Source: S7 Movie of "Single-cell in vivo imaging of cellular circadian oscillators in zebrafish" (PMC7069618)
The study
The authors made a transgenic zebrafish line, Tg(nr1d1:VNP), in which the promoter of the core clock gene nr1d1 drives a destabilised, nuclear-localised fluorescent protein (Venus-NLS-PEST), and used it to follow clock gene expression in single cells of live larvae.

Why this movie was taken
It is one of six fish (LD fish 3) raised under 12 h/12 h light–dark cycles and imaged repeatedly during development. Green is taken to be the VNP reporter. Seven two-photon stacks of the pineal gland of the same fish, seen from dorsal, sit side by side, left to right: 3.5, 4.0, 4.5, 5.0, 5.5, 6.0 and 6.5 dpf. Sessions alternate between dusk (ZT12; the .5 ages) and dawn (ZT0; the whole-day ages). Time therefore runs across the panels; the 59 frames appear to step through depth, not time (inferred from "image stacks"). Stacks were computationally aligned between ages, which may explain slanted, black-edged image areas. The fish swam freely between sessions. Z-step, depth direction and scale are not stated.

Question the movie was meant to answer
How does reporter signal in pineal gland cells compare between ages and between dawn and dusk?

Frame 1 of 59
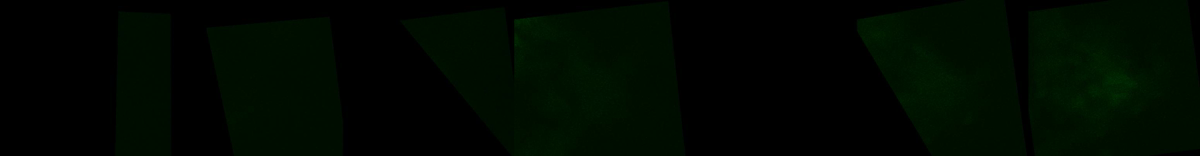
The zebrafish pineal gland is a small midline organ at the top of the forebrain, containing photoreceptor cells, projection neurons and supporting cells. In earlier work, its photoreceptors were shown to sense light directly, carry their own clocks and make melatonin at night. Within each clock, Clock and Bmal proteins drive E-box genes, including nr1d1, whose product represses bmal1 and so helps sustain the daily loop. The nr1d1 promoter here drives VNP, which is held in the nucleus and degraded quickly, so its brightness should follow recent promoter activity with some lag. The seven sessions ask whether that activity rises as the larva matures, alternates between dusk and dawn, or does both, and how far individual cells differ.

At this first depth, the stacks have not resolved any reporter-positive nuclei. The 3.5, 4.0 and 4.5 dpf tissue is almost dark, while 5.0, 6.0 and especially 6.5 dpf show only patchy haze, even in the close-up of 6.5 dpf. That haze is probably out-of-focus light from expressing cells at nearby depths, though tissue autofluorescence could contribute. Alignment leaves no tissue in view at 5.5 dpf, so that blank is not evidence of a silent clock gene, and no age or dawn–dusk comparison is yet possible.

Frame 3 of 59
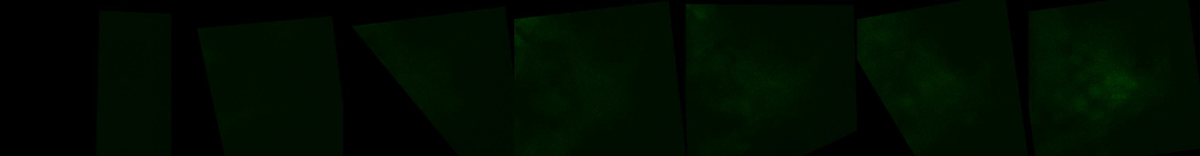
At 6.5 dpf, VNP signal is beginning to separate into rounded patches about the size of nuclei, with dimmer gaps between them. This favours the earlier idea that the haze came from reporter-expressing cells just out of focus, since diffuse autofluorescence would not be expected to break up this way. The patches differ in brightness, which could reflect unequal nr1d1 promoter activity or VNP turnover between cells, or simply how much of each nucleus lies in this plane. Whether they are pineal cells or cells in overlying tissue is not yet clear.

At 6.0 dpf a few softer patches are emerging. Tissue at 5.5 dpf has now come into view with only weak, diffuse signal, and 3.5–4.5 dpf remain nearly dark. The two later dusks, 5.5 and 6.5 dpf, therefore look different here, but imperfectly matched depth could produce that, so it is not yet evidence of developmental change. These changes reflect depth, not gene induction.

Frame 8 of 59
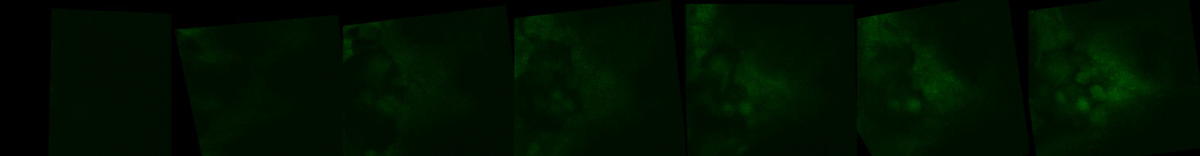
At this greater depth, VNP-positive cells are resolving at more ages. At 6.5 dpf several rounded, nucleus-sized bodies are now sharply separated by dark gaps, as expected if VNP fills nuclei while the surrounding cytoplasm stays unlabelled. A pair of similar bodies stands out at 5.5 and 6.0 dpf in a matching part of the tissue, with fainter ones at 4.5 and 5.0 dpf. They may be the same cells seen in successive sessions, though this depth range cannot establish that, or that they are pineal cells.

The 5.5 dpf tissue now resembles 6.0 and 6.5 dpf, so its earlier emptiness was at least partly a depth mismatch. Beside the rounded bodies, a grainy wedge has brightened without breaking into nuclei; the earlier attribution of the haze to expressing cells is therefore less secure there, and autofluorescence is possible.

Signal is strongest at 6.5 dpf, hinting at more reporter with age, but 3.5 and 4.0 dpf remain unresolved and dusk versus dawn cannot yet be judged.

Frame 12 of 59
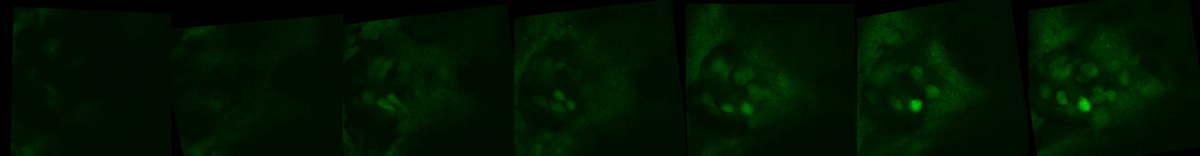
Pineal-region cells now differ clearly in VNP level. At 6.5 dpf, two neighbouring nuclei have both gained crisp edges, yet one is much brighter, so depth alone is a weaker explanation than before. Unequal nr1d1 promoter activity, clock phase or VNP turnover are all possible. Nearby, one of two touching nuclei fades with depth while its partner stays visible, as expected when the optical section leaves one cell before another rather than when expression changes.

A similarly dominant nucleus lies in a matching position at 6.0 dpf. If it is the same cell, it stands out at both dawn and dusk, suggesting a cell-specific expression level on top of any daily rhythm. At 5.5 dpf the corresponding nuclei are more alike and dimmer, and those at 4.5 and 5.0 dpf are dimmer still and slimmer, perhaps because they are cut at a different angle.

Faint patches are emerging at 3.5 dpf, while 4.0 dpf stays hazy. Later ages look brighter overall, but dawn and dusk do not yet separate consistently.

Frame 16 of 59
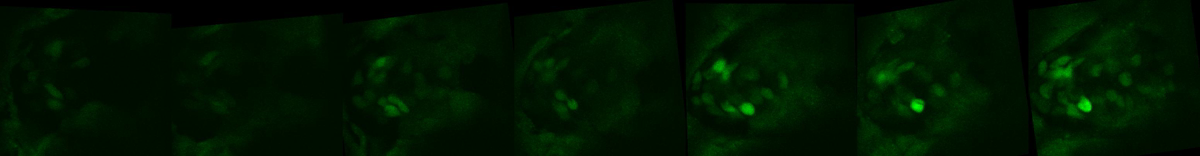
Reporter-positive cells now form a loose ring around a dark centre, clearest at 5.5 and 6.0 dpf. This suits a pineal vesicle, where photoreceptors are known to surround a lumen, but a reporter confined to nuclei would also leave photoreceptor cell bodies and processes dark, or the area could hold unlabelled cells. At 6.0 dpf a rounded nucleus fades as a slim one beside it sharpens and a brighter patch emerges, so the section is moving through successive cells. The grainy wedge fades without resolving into nuclei, making autofluorescence or other overlying tissue more likely there.

At 5.5 dpf one nucleus now dominates in the position matching 6.0 and 6.5 dpf, so its earlier dimness was at least partly a depth mismatch.

Several nuclei have resolved at 3.5 dpf and somewhat fewer at 4.0 dpf, though the brightest at the two ages are nearly equal. The 4.5 and 5.5 dpf dusks look brighter than the dawns that follow them, hinting at a daily nr1d1 rhythm on top of the rise with age, but 3.5 dpf barely exceeds 4.0 dpf. The dominant cell also stays bright at 6.0 dpf dawn, and depth matching still limits the comparison.

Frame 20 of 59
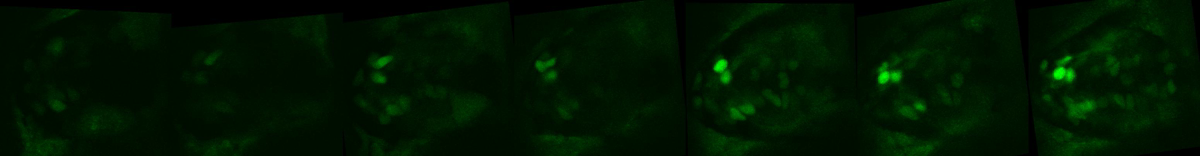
A second group of strongly expressing cells comes into the section across the ring from the earlier dominant nucleus. At 6.0 dpf the bright patch sharpens into two touching nuclei, the first brighter, with a smaller one emerging beside them. The slim nucleus nearby and the old dominant cell fade as the section leaves them, so this is depth, not induction. Similar small clusters lie in matching positions at 4.5, 5.0, 5.5 and 6.5 dpf, with a single slim nucleus at 4.0 dpf. High VNP expression is therefore not confined to one unusual cell, and may mark a cell type or position.

These cells weaken my earlier dusk-over-dawn hint: the 6.0 dpf dawn cluster now rivals 5.5 dpf dusk, and 4.0 dpf is no longer clearly dimmer than 3.5 dpf. Dimmer ring nuclei still look more numerous at 4.5 than at 5.0 dpf, so rhythm strength could differ between cells, though unequal depth remains possible. The rise with age holds better.

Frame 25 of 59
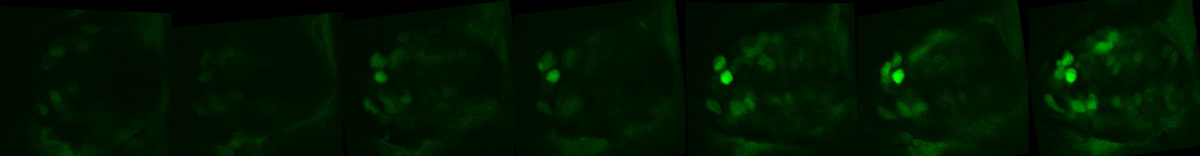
The same small group of high-expressing cells can now be followed through matching depths in several sessions, which strengthens the idea that these cells persist from day to day. At 5.5, 6.0 and 6.5 dpf, one nucleus of the touching pair fades while its partner becomes the brightest, a handover that reflects the section passing from one cell to the next, not a change in promoter activity. The partner also dominates at 5.0 dpf, so it stands out at both dawns and dusks. Its level is not fixed, however: its peak is slightly higher at 5.0 than at 4.5 dpf, almost twice as high again at 5.5 dpf, and then level at 6.0 dpf. A rise between 5.0 and 5.5 dpf with no drop by the next dawn looks more like maturation or slow VNP loss than a strong daily swing, although signal near the display ceiling could hide small changes.

Further round the ring at 6.5 dpf, an elongated nucleus emerges from haze, so that haze was at least partly VNP from a nearby cell.

Dimmer ring cells look different: more of them resolve at 4.5 and 5.5 dpf than at the following dawns, whereas 4.0 dpf is only slightly dimmer than 3.5 dpf. This revives the dusk-over-dawn hint, possibly limited to certain cells, though unequal depth could still contribute.

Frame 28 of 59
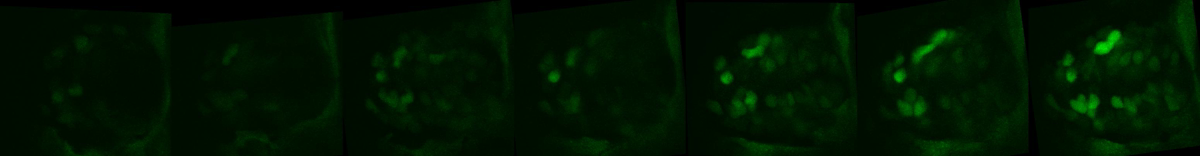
The pineal region contains a further set of strongly expressing cells, along one flank of the ring. At 6.5 dpf the elongated nucleus I described earlier is joined by a second that brightens beside it, so this is at least two touching cells. As they strengthen, the previously dominant partner steadily dims, again a handover with depth. Similar elongated signal sharpens in matching positions at 5.5 and 6.0 dpf, while 4.0, 4.5 and 5.0 dpf show weaker, slimmer nuclei there.

These cells provide a useful internal comparison. At 6.0 dpf dawn they remain strong, yet the smaller nuclei extending along both flanks are less distinct than at 5.5 or 6.5 dpf dusk. A general loss of signal should dim both groups, so cell-specific rhythms are possible, with only the dim cells falling by dawn. The average signal along the flanks is nearly the same at 5.5 and 6.0 dpf, however, which fits nuclei lying slightly out of the section better than nuclei that have lost VNP. The tissue is tilted in these stacks, so different parts of the gland come into focus at different depths, and a local mismatch is the simpler explanation for now.

The 4.5 and 5.0 dpf stacks differ more. Many dim nuclei line both flanks at 4.5 dpf dusk, while few can be made out at 5.0 dpf dawn.

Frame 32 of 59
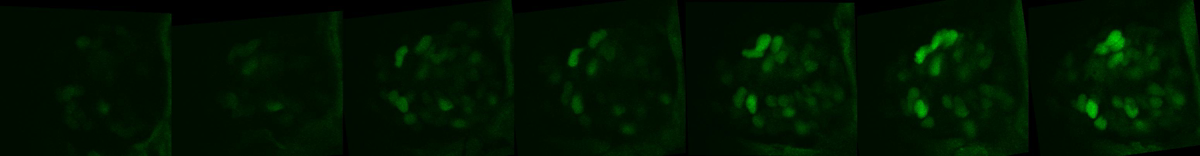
The strongly expressing group on the opposite flank turns out to contain another very bright cell. At 6.5 dpf a nucleus emerges beneath its touching neighbours and becomes the brightest of that cluster as they dim, while the old dominant pair all but disappears. A matching nucleus strengthens at 6.0 dpf dawn and 5.5 dpf dusk, with about half that signal at 4.5 dpf dusk and 5.0 dpf dawn. This cell therefore changes little between dusk and dawn within either pair of sessions, but about doubles from 5.0 to 5.5 dpf. The elongated group also gains a third nucleus at 6.5 dpf as one of the first two fades, showing how closely these cells are packed.

The smaller flank nuclei at 6.0 dpf have now come into view and are about as bright as at 5.5 dpf, so their earlier indistinctness was mostly depth. The 4.5 and 5.0 dpf sessions still differ: roughly half again as many nuclei resolve at 4.5 dpf dusk, and the flanks are dimmer at 5.0 dpf dawn. A dusk peak in dim cells thus remains plausible at that age but is not evident a day later. At 4.0 dpf one slim nucleus sharpens on the flank, so expressing cells exist there despite the low overall signal.

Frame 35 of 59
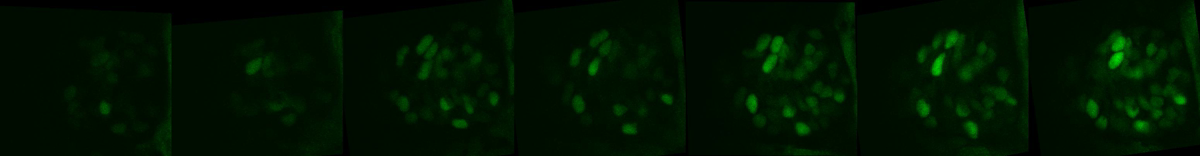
The elongated group on one flank includes another strongly expressing cell just inside the others. At 6.0 dpf its tapered nucleus sharpens and becomes the brightest there as its outer neighbours dim, and a dark gap now separates them, so these are distinct cells crossed at successive depths, not cells being switched on. Matching nuclei strengthen from 4.0 to 6.5 dpf.

This cell complicates a simple dusk-high rule. At 4.0 dpf dawn it is the brightest nucleus in the section, with no clear counterpart at 3.5 dpf dusk, and at 5.0 dpf dawn it is brighter than at 4.5 dpf dusk, by about a third. It is also at least as bright at 6.0 dpf dawn as at 5.5 dpf dusk. It may have switched on expression around day 4 and kept rising, or peak later than its neighbours; a mismatched depth at 3.5 dpf could also hide it.

The smaller, dimmer nuclei behave differently early on: they are brighter at 4.5 dpf dusk than at 5.0 dpf dawn, supporting a dusk bias at that age. At 5.5 and 6.0 dpf, however, the same flanks are closely matched, so the bias is not repeated in the next pair of sessions.

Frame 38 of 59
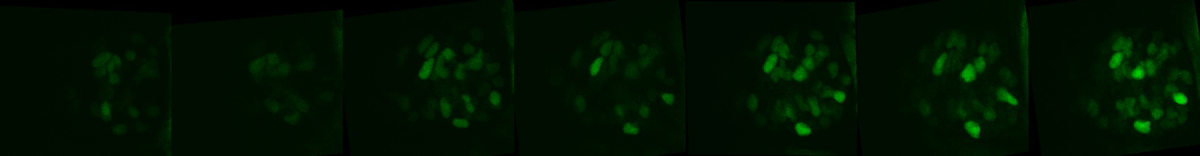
A further pair of strongly expressing cells lies just inside the elongated flank group. At 6.0 dpf a broad, rounded nucleus sharpens out of haze and becomes the brightest nearby, with a dimmer one touching it, while the tapered nucleus fades. This is again one cell layer giving way to another with depth, and that haze was largely VNP from the pair. Counterparts brighten at 5.5 and 6.5 dpf, so the main cell is probably strong at both dusk and the 6.0 dpf dawn. At 5.0 dpf dawn only faint signal occupies that place, although 4.5 dpf dusk shows nuclei there; a low phase, late maturation or a depth offset could explain this.

At 3.5 dpf several nuclei now emerge where the flank group should be, while the bright 4.0 dpf nucleus fades. This corrects my last note: its apparent absence at 3.5 dpf was probably at least partly depth, which weakens the idea of switch-on around day 4. It still looked brighter at 4.0 dpf than any likely match here.

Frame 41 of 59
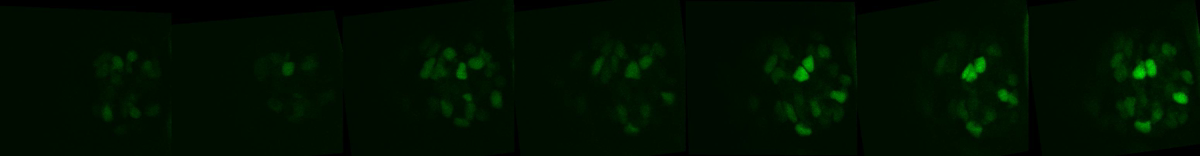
The inner pair at 6.5 dpf proves to be two equally strong expressers. The second nucleus brightens steadily until it rivals the first, with a thin dark gap between them, while the outer flank nuclei fade as the section leaves them. The same pair is crisp and bright at 5.5 dpf dusk and 6.0 dpf dawn, so my description of the partner as dimmer reflected depth, and both cells probably keep a high baseline of nr1d1 promoter activity at these ages.

At 5.0 dpf dawn a matching pair now emerges, so its near absence was also partly depth. It remains dimmer than at 5.5 dpf, and one nucleus looks weaker than its 4.5 dpf counterpart, leaving room for a daily dip while the cells mature.

At 4.0 dpf dawn one nucleus in the corresponding position sharpens into the brightest in that section, at least matching those at 3.5 dpf dusk, although its neighbours stay faint. Any dusk bias therefore still looks specific to certain cells, not uniform across the gland.

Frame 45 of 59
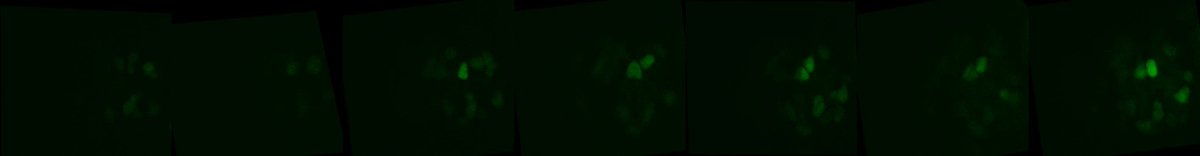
The section is now leaving most of the reporter-expressing layer: ring nuclei dim at every age, while a few inner cells persist. At 6.5 dpf one nucleus of the inner pair fades steadily as its partner stays bright until a slight final dimming, so the partner probably extends deeper. On the opposite side, a bright nucleus gives way to a dimmer one touching it. Expression need not have changed; the gland's deep edge, with some light lost to scattering, would explain the broad fading.

The inner pair at 5.0 dpf dawn sharpens around a thin gap and holds its signal while the 5.5 and 6.0 dpf pairs dim, so it now approaches 5.5 dpf. My earlier same-plane contrast therefore overstated a dawn dip. Each cell's brightest plane is the fairer comparison, and there 5.5 dpf still exceeds 5.0 dpf, which could reflect maturation, time of day or both.

The 4.0 dpf nucleus fades to match a neighbour, while one slim nucleus still dominates at 4.5 dpf, so cell-to-cell differences persist here.

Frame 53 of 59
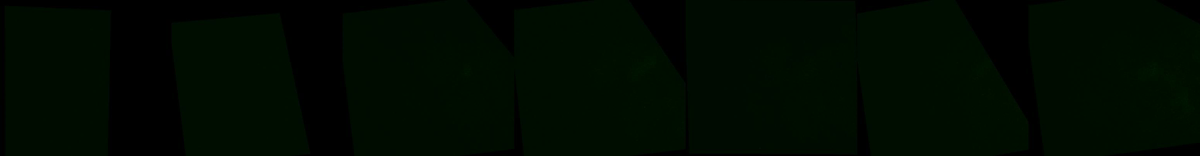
The section has now passed beyond the resolvable VNP-positive cells at every age, with no new layer of nuclei taking over. Most of the loss comes early in this interval, the dimmest ring cells going first, then the flank cells, and the inner cells last. At 6.5 dpf one nucleus of the inner pair outlasts its partner, supporting my suggestion that it extends further in depth. The slim 4.5 dpf nucleus also persists after its neighbours, while 5.0 dpf keeps only a faint trace of its pair.

Many nuclei dim in place while keeping their outlines, which looks more like out-of-focus light or weakening detection than clean tissue edges. My "deep edge of the gland" reading is therefore less certain, and unlabelled or undetected cells could lie beyond. At 3.5 and 4.0 dpf alignment also removes tissue, although most nuclei there had nearly vanished beforehand. This fading says nothing new about dawn versus dusk, because brighter cells would outlast dimmer ones regardless of clock phase.

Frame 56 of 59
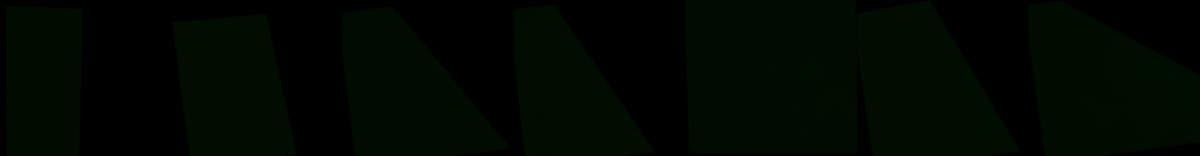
The pineal region shows no new reporter-expressing cells at this depth, and the last traces of VNP are going. The faint patch at 4.5 dpf fades early, and at 6.5 dpf one inner nucleus lingers weakly before merging into the background, again outlasting its neighbours. The 5.0 dpf pair dims first, then alignment removes the tissue that held it, so its final disappearance says nothing about nr1d1 promoter activity.

The 5.5 dpf stack is the most useful check: its tissue stays almost fully in view, yet only a faint grainy texture remains where the ring was. Loss of signal there is therefore not due to cropping, and suggests the section lies below the strongly expressing cells, although scattering could still hide weak ones. With every age now near background, this depth cannot separate maturation from a dawn–dusk rhythm; that comparison rests on the brighter planes above.

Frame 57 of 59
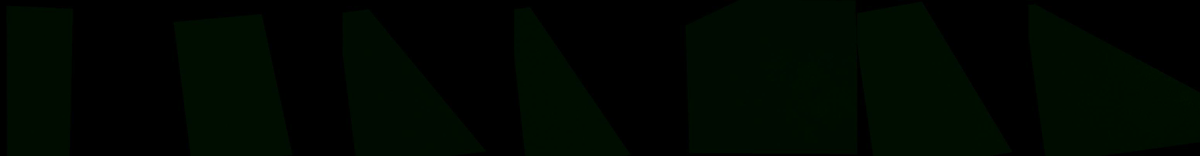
The reporter-positive cells stay out of reach at this depth, and no new nuclei appear at any age. The close-up change at 5.0 dpf is only alignment removing more tissue, not cells losing VNP.

At 5.5 dpf, strong brightening shows a weak, grainy patch near where the ring lay, without nuclear outlines, and a fainter texture at 6.5 dpf. This is probably out-of-focus or scattered VNP light from the cells above, although autofluorescence or weak, unresolved expressers could contribute. Signal this close to background cannot rank the ages or separate dusk from dawn, so the even glow in the other sessions should not be read as nr1d1 promoter activity.

The biological reading therefore still rests on the brighter planes: expression tends to rise with age, cells differ strongly in level, and a dusk bias in dimmer cells is supported mainly by 4.5 versus 5.0 dpf.

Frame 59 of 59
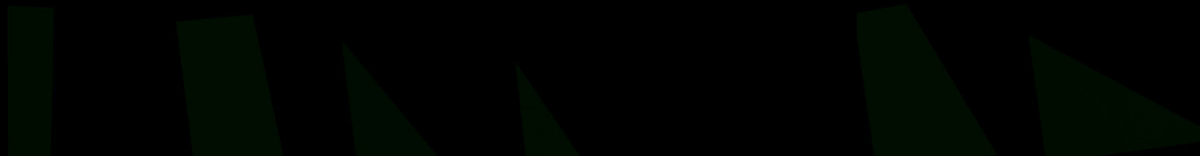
The pineal region yields no further VNP-positive cells by the last depth, so the stack ends without a second expressing layer in the tissue still in view. At 5.5 dpf the weak grainy patch persists in the remaining tissue without resolving into nuclei, until alignment removes that session entirely; its final blank therefore says nothing about nr1d1 promoter activity. The faint texture at 6.5 dpf also lingers without outlines, which still fits scattered light from the cells above, though autofluorescence or weak expressers remain possible.

Across the whole depth series, nr1d1 reporter expression in this fish rises with age in steps and differs strongly between neighbouring cells. Comparing each matched nucleus at its own brightest depth, typical signal grows about 1.5-fold from 5.0 dpf dawn to 5.5 dpf dusk and about 1.25-fold from 6.0 dawn to 6.5 dusk, but hardly changes over the nights between 4.5 and 5.0 or 5.5 and 6.0 dpf. Dim cells, including those that drop out of view, fall by about a fifth from 4.5 to 5.0 dpf, while bright ones hold or rise. A daily rhythm riding on maturation could give these steps, but because every dawn session falls at a different age from every dusk session, separating the two would need closer time points.

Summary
Pineal cells run a daily clock in which Clock–Bmal activates *nr1d1*, whose product represses *bmal1* (shown in mammals, PMC3066191). Short-lived nuclear VNP approximately reports recent *nr1d1* promoter activity. The movie steps through depth in seven sessions from 3.5 to 6.5 dpf, so nuclei that appear or fade within a panel are entering or leaving the section, not switching expression. The gland is tilted, so the section sweeps from one end to the other. The first planes show only haze. By frame 16, VNP-positive nuclei form a loose ring around a dark centre, and frames 20–41 cross closely packed cells along both flanks. By frame 45 mainly inner cells remain, and by frame 53 no nuclei resolve clearly.

Across ages, few, weak nuclei are visible at 3.5 and 4.0 dpf, more at 4.5 and 5.0 dpf, and many strong ones from 5.5 dpf. Some cells, apparently the same ones, are the brightest in several successive sessions. Expression rises in steps, mostly between a dawn and the next dusk, so it probably combines maturation, cell-specific level and a daily rhythm.

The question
The movie answers it partly. Signal rises with age: within dusks, 6.5 and 5.5 dpf exceed 4.5 and 3.5 dpf, and within dawns 6.0 exceeds 5.0 and 4.0 dpf (frames 16 and 32). For nuclei matched between sessions and compared at their own brightest depths, median signal about doubles from 4.0 dawn to 4.5 dusk (few matches), is unchanged to 5.0 dawn, rises about 1.5-fold to 5.5 dusk, is unchanged to 6.0 dawn, and rises about 1.25-fold to 6.5 dusk. Signal thus climbs over the light phase and mostly pauses overnight. A real fall by dawn is seen mainly in dim cells from 4.5 to 5.0 dpf, by about a fifth (frames 28–35). The apparent deficit at 6.0 versus 5.5 dpf in single planes is largely depth. From 3.5 to 4.0 dpf too few cells match to judge. In the paper's other fish, LD fish 1 shows the same 5.0–5.5 dpf rise and a clear drop by 6.0 dpf, LD fish 4 shows no such drop, and a fish raised in constant darkness rises more evenly. Unknown imaging settings, two times per day and signal near the display ceiling in the brightest cells leave amplitude and phase unresolved. The first and last frames are uninformative.

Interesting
1. Small groups of cells stay exceptionally bright in matching positions at dusk and dawn (frames 16–41), but they too nearly double between 5.0 and 5.5 dpf and then hold. They may be a distinct cell type or cells with more transgene activity. In the paper's movie of a gland double-labelled for *aanat2*, a gene of melatonin-producing cells, the brightest VNP nuclei appear to lie in labelled cells, which suggests photoreceptors. I am fairly confident of the pattern, less of identity. Photoreceptor and projection-neuron markers, plus endogenous *nr1d1* in situ, would test this.

2. From 4.5 to 5.0 dpf dim cells fall while several bright ones hold or rise by up to about a third (frames 28–35), and one 4.0 dpf nucleus is strong while its neighbours are faint (frame 41). Neighbouring cells may differ in phase, amplitude or timing of maturation. Confidence is low to moderate, because the next night shows little such contrast here. Hourly tracking of whole-nucleus VNP, with a constitutive nuclear reference, would test it.

3. VNP-positive nuclei surround a dark centre (frame 16). It could be the pineal lumen, but in the *aanat2* double-labelled gland labelled cell processes fill the space inside the nuclei, so photoreceptor cytoplasm is at least as likely. Confidence is moderate for the ring, low for the lumen. A membrane label and a pan-nuclear stain would distinguish them.

